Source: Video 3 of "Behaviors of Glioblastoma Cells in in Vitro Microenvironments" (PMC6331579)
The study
The authors culture four human glioblastoma cell lines (LN229, SNB19, U87, U251) in arrays of hollow micro-chambers moulded in collagen I gel (6 mg/mL) and closed with a collagen top layer, and compare their shape, proliferation, migration and invasion into the gel.

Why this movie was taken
It is one of a set of four time-lapse movies, one per cell line, of migration in one collagen micro-chamber on Day 1; this one shows U87. The cells express green fluorescent protein introduced by lentivirus, so green marks the cells; the collagen is not labelled. Single panel, fluorescence, presumably the inverted microscope used for time-lapse. The chambers are 200 × 200 µm in top view; no scale bar or clock is printed. The methods give one image every 15 min for 12.25 h in a stage incubator (37 °C, 5% CO2), which fits the 50 frames, although the movie's own legend does not state its timing.

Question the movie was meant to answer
How do U87 cells move and arrange themselves in a collagen micro-chamber over this period?

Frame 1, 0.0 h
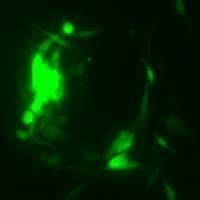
U87 cells, a human glioblastoma line, sit here in a hollow box whose floor, walls and lid are all collagen I, so a cell can crawl along a surface, cling to its neighbours or push into the gel. In other work, such cells grip collagen through integrins, extend actin-driven protrusions and pull themselves forward with myosin, while cadherins such as N-cadherin can hold neighbours together; the movie labels none of these. Cytoplasmic GFP shows only where the cell bodies and thicker processes are. The recording asks whether adhesion to collagen or to other cells wins over about half a day.

On Day 1 the cells are already attached and unevenly distributed. Most gather in a compact mass against one wall, its GFP too saturated to separate individual cells, with slender processes or elongated cells reaching from its end toward a corner. Two bulky cells or small groups lie near the diagonally opposite corner, and thin spindle cells stretch along the facing wall, probably guided by it. The middle is nearly empty. A few rounded cells could be weakly attached, preparing to divide or dying; one frame cannot tell. Spindle cells beyond the chamber outline may lie in the gel or between its layers, so they do not yet prove invasion.

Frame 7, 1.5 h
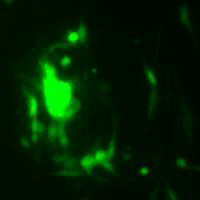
The U87 mass is holding together while individual cells at its edges switch quickly between spread and rounded shapes, so cell-cell cohesion and collagen adhesion are both in play. The mass moves off its wall into the chamber and tapers into a pear shape. Not all of this shift is its own: specks and a spindle outside the chamber drift the same way, so the gel or the field is moving, and relative to them the mass advances only about 15 µm. Neighbours probably pull on one another harder than their wall contacts resist. A rounded cell at its lower edge stays behind and, by 1.5 h, has stretched along the wall, while other cells or processes trail from the mass's end.

The far group rearranges fastest: its cells spread along the wall, form a chain with extended ends, then contract by 1.5 h into two compact bodies that keep one slender arm, as expected from alternating actin-driven protrusion and myosin contraction. A cell beside it separates and rounds by 0.8 h, then jumps to and fro by up to about 30 µm between frames, as a loosely held cell might. A spindle above the mass rounds between 1.0 and 1.5 h. Loss of adhesion or preparation for division could explain either, but no division is visible.

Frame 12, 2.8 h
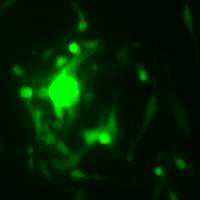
The U87 mass is compacting like a small spheroid while keeping traction links to its surroundings. It changes from a pear shape into a nearly round body farther from its wall, probably because cortical myosin tension and cell-cell adhesion pull its cells together; saturation hides whether they rearrange inside. By 2.8 h it has a broad extension, or an elongated cell, toward the upper chamber edge, and shorter ones below and toward the near wall, where a cell has rounded.

The far group leaves its corner and moves inward, stretching into a spindle by 2.0 h, bulging toward the mass at 2.5 h, then resolving into two rounded bodies. A thin strand briefly bridges it to cells below the mass, so pulling between cells could help, but active crawling is equally plausible. One cell stays at the lower wall.

Above the mass, a former pair splits: the brighter rounded cell approaches the mass, while its partner moves away behind a slender leading process. Cohesion and dispersal therefore operate side by side.

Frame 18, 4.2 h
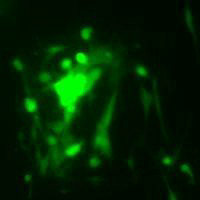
The U87 mass does not keep rounding up: cells at its surface regain traction, so the earlier spheroid-like compaction was reversible. Its outline turns angular by 3.2 h. From 3.5 h an elongated cell or broad protrusion grows from the side facing the open chamber, and by 4.2 h a tapered tail reaches down as well, leaving the mass pulled between opposing contacts. Its core nevertheless stays together.

The far pair separates by 3.2 h. One cell crawls toward the cells below the mass as a compact spindle; the other forms a long, tapering body aligned toward the upper chamber. Actin-driven protrusion with myosin contraction probably drives both, but the guiding cue is unknown.

Contacts are also temporary. A small rounded cell above the mass touches it around 3.0–3.5 h, then becomes distinct again. The supposedly dispersing cell higher up retracts its process by about 3.2 h and drifts back, so its departure was not sustained. The lower-wall cell rounds, then moves inward without visibly dividing.

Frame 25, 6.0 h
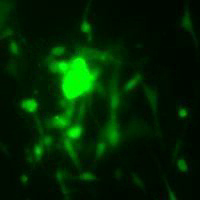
The U87 mass completes another stretch-and-recoil cycle, which strengthens the view that its cells keep testing contacts without giving up cohesion. By 4.5 h it is drawn out, with a thin process reaching almost to the rounded cell at the near wall. That process thickens by 5.0 h, points downward at 5.5 h and is withdrawn by 6.0 h, leaving a compact body merged in outline with the bright cell above. Probably the process's adhesions yielded before the core's cell-cell contacts did; overlap in depth could mimic that merger.

Below the mass, two bright cells briefly join at 5.8 h and separate by 6.0 h, while slender strands still link this region to the mass.

Rounding is often reversible here: the uppermost cell becomes bipolar from 5.5 h, and a cell in the facing half stretches, rounds, then re-extends along a different axis. A round cell at or just outside the facing wall behaves differently. It travels up about 80 µm in two frames, between 4.8 and 5.2 h, moves outward and partly returns, without stretching. A path so fast and reversible suggests a weakly attached cell carried or rolling along a gel surface; amoeboid crawling is possible, but spindle-like traction is unlikely.

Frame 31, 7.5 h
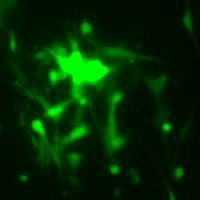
The U87 mass switches from compact recoil to pulling in several directions. Its surface cells first regain traction toward the open chamber, drawing it into a wedge by 6.5–7.0 h, then extend upward, downward and toward the near wall, leaving it star-shaped at 7.5 h. The core shifts upward without fragmenting. Probably several adhesive contacts now share the load, so no single pull dominates.

Below, one cell fans out at 6.7 h, then becomes bipolar, reaching toward the mass's downward arm and the near wall by 7.5 h. Its neighbour crawls away, then turns back.

In the open half, a short spindle travels down to the top of the long vertical cell by 7.2 h and rounds there. The resulting dumbbell is thus better read as two cells meeting, perhaps adhering, than as a division. The near-wall cell moves downward and looks double at 7.2 h but single at 7.5 h, so a completed division is not supported; overlapping cells or transient constriction could explain it.

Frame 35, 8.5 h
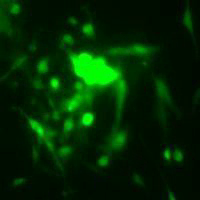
The U87 mass now gives up edge cells while its core stays together, so cohesion is weaker at the surface. On the near-wall side a rounded cell hangs by a neck at 7.8 h and is free by 8.2 h, when a dimmer one also separates; the upward arm gives way to separate rounded cells. Some arms of the star were thus probably individual cells whose contacts failed under tension. The core is most elongated at 8.0 h, while the near-wall cells still hold it, and shortens into a lobed body by 8.5 h once they are free. That order fits a core stretched between anchors and recoiling when one side lets go.

The upper cell of the dumbbell slides up to the mass, its tail thinning toward the lower body that stays behind, which supports two cells. Below the mass, a spindle rounds brightly by 8.0–8.2 h and remains round; mitotic rounding is possible, but it has not divided.

Near the lower end of the facing wall, at or outside the chamber outline, the paired rounded cells look like daughters but are two cells that converged from opposite directions. Beyond the near wall, a spindle outside the chamber travels upward and rounds.

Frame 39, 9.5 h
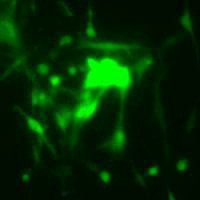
The U87 mass stays cohesive but moves when its anchors change. A thin process toward the near-wall side lengthens until 9.0 h and is gone by 9.2 h, when the core shifts toward the open chamber and becomes blockier. Release of one adhesion under tension would explain this, though surface cells crawling that way could contribute. The link to the lower body thins to a strand yet holds, so some connections yield without breaking.

The bright rounded cell below the mass re-spreads into a spindle from 8.8 h and by 9.5 h joins a neighbour attached to the mass. It never visibly divides, which weakens the mitotic reading and favours reversible loss of adhesion.

Recruitment and separation continue together: a broad cell from the facing half crawls up beside the mass, while the two rounded cells near the lower end of the facing wall drift apart, so their meeting formed no lasting bond. The detached near-wall cells have not rejoined the core.

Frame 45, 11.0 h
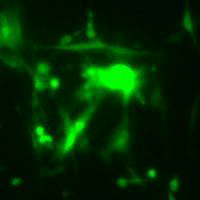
The U87 mass stays intact while its link to the cells below is drawn out. The spindle there crawls down and away from 9.8 h, its trailing process thinning until only a faint but continuous strand reaches toward the core by 11.0 h; a second cell closes in from 10.2 h and aligns with it. Meanwhile the core shifts toward the open chamber and draws out a blunt arm toward the near wall, as if pulled both ways. The lower body on the other tether elongates away from the core at 10.0–10.2 h, toward the lower wall, then shortens again. Its tether persists throughout, so this connection takes the extra load without parting.

The broad cell credited earlier as a recruit does not stay: it passes to the upper chamber edge and lengthens there, end to end with the existing spindle, probably by contact guidance.

Near the wall, a bright rounded cell looks double at 9.8–10.0 h, then single beside a dimmer neighbour, arguing for a passing cell rather than division. The spindle below it rounds by 10.5 h and becomes a three-lobed cluster at 11.0 h; blebbing, early fragmentation, division or overlap with its lower neighbour remain possible.

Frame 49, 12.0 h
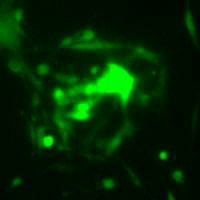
The U87 mass draws back the two cells that had stretched away below. They shorten and, mostly between 11.5 and 11.8 h, both jump toward the core, the lower one by about 35 µm and the upper by about 20 µm, leaving compact bodies beside it at 12.0 h. So abrupt a return suggests that a distal adhesion let go and myosin tension recoiled the cells along a link that had never fully broken, though rapid crawling could contribute.

The near-wall arm loosens into several lobes by 11.5 h, then sheds a small round cell while a narrower arm reaches toward a detached cell that has moved back inward. The core turns angular, probably under tension from several anchors.

The three-lobed cluster becomes one bright round body by 11.2 h and stays so, which argues against fragmentation or completed division; retracted blebs or cells that overlap remain possible. At the upper edge, the end-to-end spindles part as one slides to the corner.

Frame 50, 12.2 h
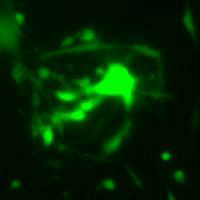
The U87 cells around the mass re-extend within 15 minutes while the core barely changes, so the recoil seen at 12.0 h was again temporary. The two cells below the core draw apart into a chain: the upper stays joined to the mass by a short link, and the lower sends a broad process toward the near wall, as expected if actin-driven protrusion restores traction after contraction.

The detached round cell near that wall lengthens toward the core just as the core's arm shortens, so the two do not join. The bright round body below it also elongates without dividing, which favours a viable cell re-spreading over one that is dying. The upper-edge spindle lengthens along the wall, consistent with contact guidance.

On the facing side, a dim cell becomes a thin spindle crossing the chamber outline; it may be entering the gel, but a path above or below the wall is possible. The recording thus ends with a cohesive core and an exchanging, motile periphery.

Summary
U87 cells balance grip on collagen, probably through integrins, against adhesion to one another, and actin-myosin contraction presumably loads both. At 0.0 h most form a cohesive mass against one wall, with other cells scattered around the chamber. By 2.8 h the mass leaves that wall and rounds up like a small spheroid. Its surface cells then regain traction: it is angular and tailed at 4.2 h, recoils by 6.0 h and is star-shaped at 7.5 h. Edge cells detach around 7.8–8.2 h, yet the core never breaks up. It is in the opposite half of the chamber by 11.0 h and remains there at 12.2 h. Around it, single cells repeatedly stretch, round, join and part. Two cells below stretch their link thin by 11.0 h, recoil to the core by 12.0 h and re-extend by 12.2 h. Spindles line the upper wall late on, consistent with contact guidance. GFP shows none of the adhesion or motor proteins.

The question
U87 cells arrange themselves as one lasting aggregate surrounded by motile, exchanging cells, and they move both collectively and singly. The aggregate travels across the chamber while changing shape (0.0, 4.2, 7.5 and 11.0 h); single cells alternate between spindle and compact forms, and some follow walls (11.0 and 12.2 h). A few round cells at or outside the facing wall jump tens of micrometres between frames without stretching; they are probably loosely held and should not be counted as crawlers. The authors' own Day 3 confocal movie of U87 also shows a cluster with strands reaching outward, so the arrangement seems to last. The movie answers the question partly. Arrangement and general behaviour are clear, but saturation hides movement inside the mass, cell identities are sometimes uncertain, and the single projected view cannot separate floor, lid and gel. Invasion is therefore unproven, including the spindle crossing the outline at 12.2 h. One chamber cannot establish what is typical of U87.

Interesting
First, the aggregate crosses roughly half the chamber. Specks and a spindle outside the chamber drift about 10–20 µm in the first 3 h, so the early displacement is partly drift or gel settling. They then stay nearly still, while the aggregate covers about 90 µm between 3.0 and 11.0 h (taking the chamber as 200 µm wide). I am confident of that displacement, not its cause. Surface cells may tow the core, or wall anchors may release. Mosaic nuclear labels, traction imaging and myosin inhibition could distinguish these.

Second, cells round and re-spread without a confirmed division, so roundness alone is a poor sign of mitosis or death. Reversible rounding is fairly secure; whether it reflects adhesion loss or a switch of migration mode is a guess. Nuclear, cell-cycle and focal-adhesion reporters would test it.

Third, a thin link between the core and the lower body persists from 8.5 h to the end, dimming only slightly after 11.0 h. It could be a retraction fibre, an adherent process or, less surely, a tumour microtube, a membrane connection described in other glioblastoma work (PMC10847113). Membrane labelling, confocal imaging, laser cutting and dye transfer could tell them apart.

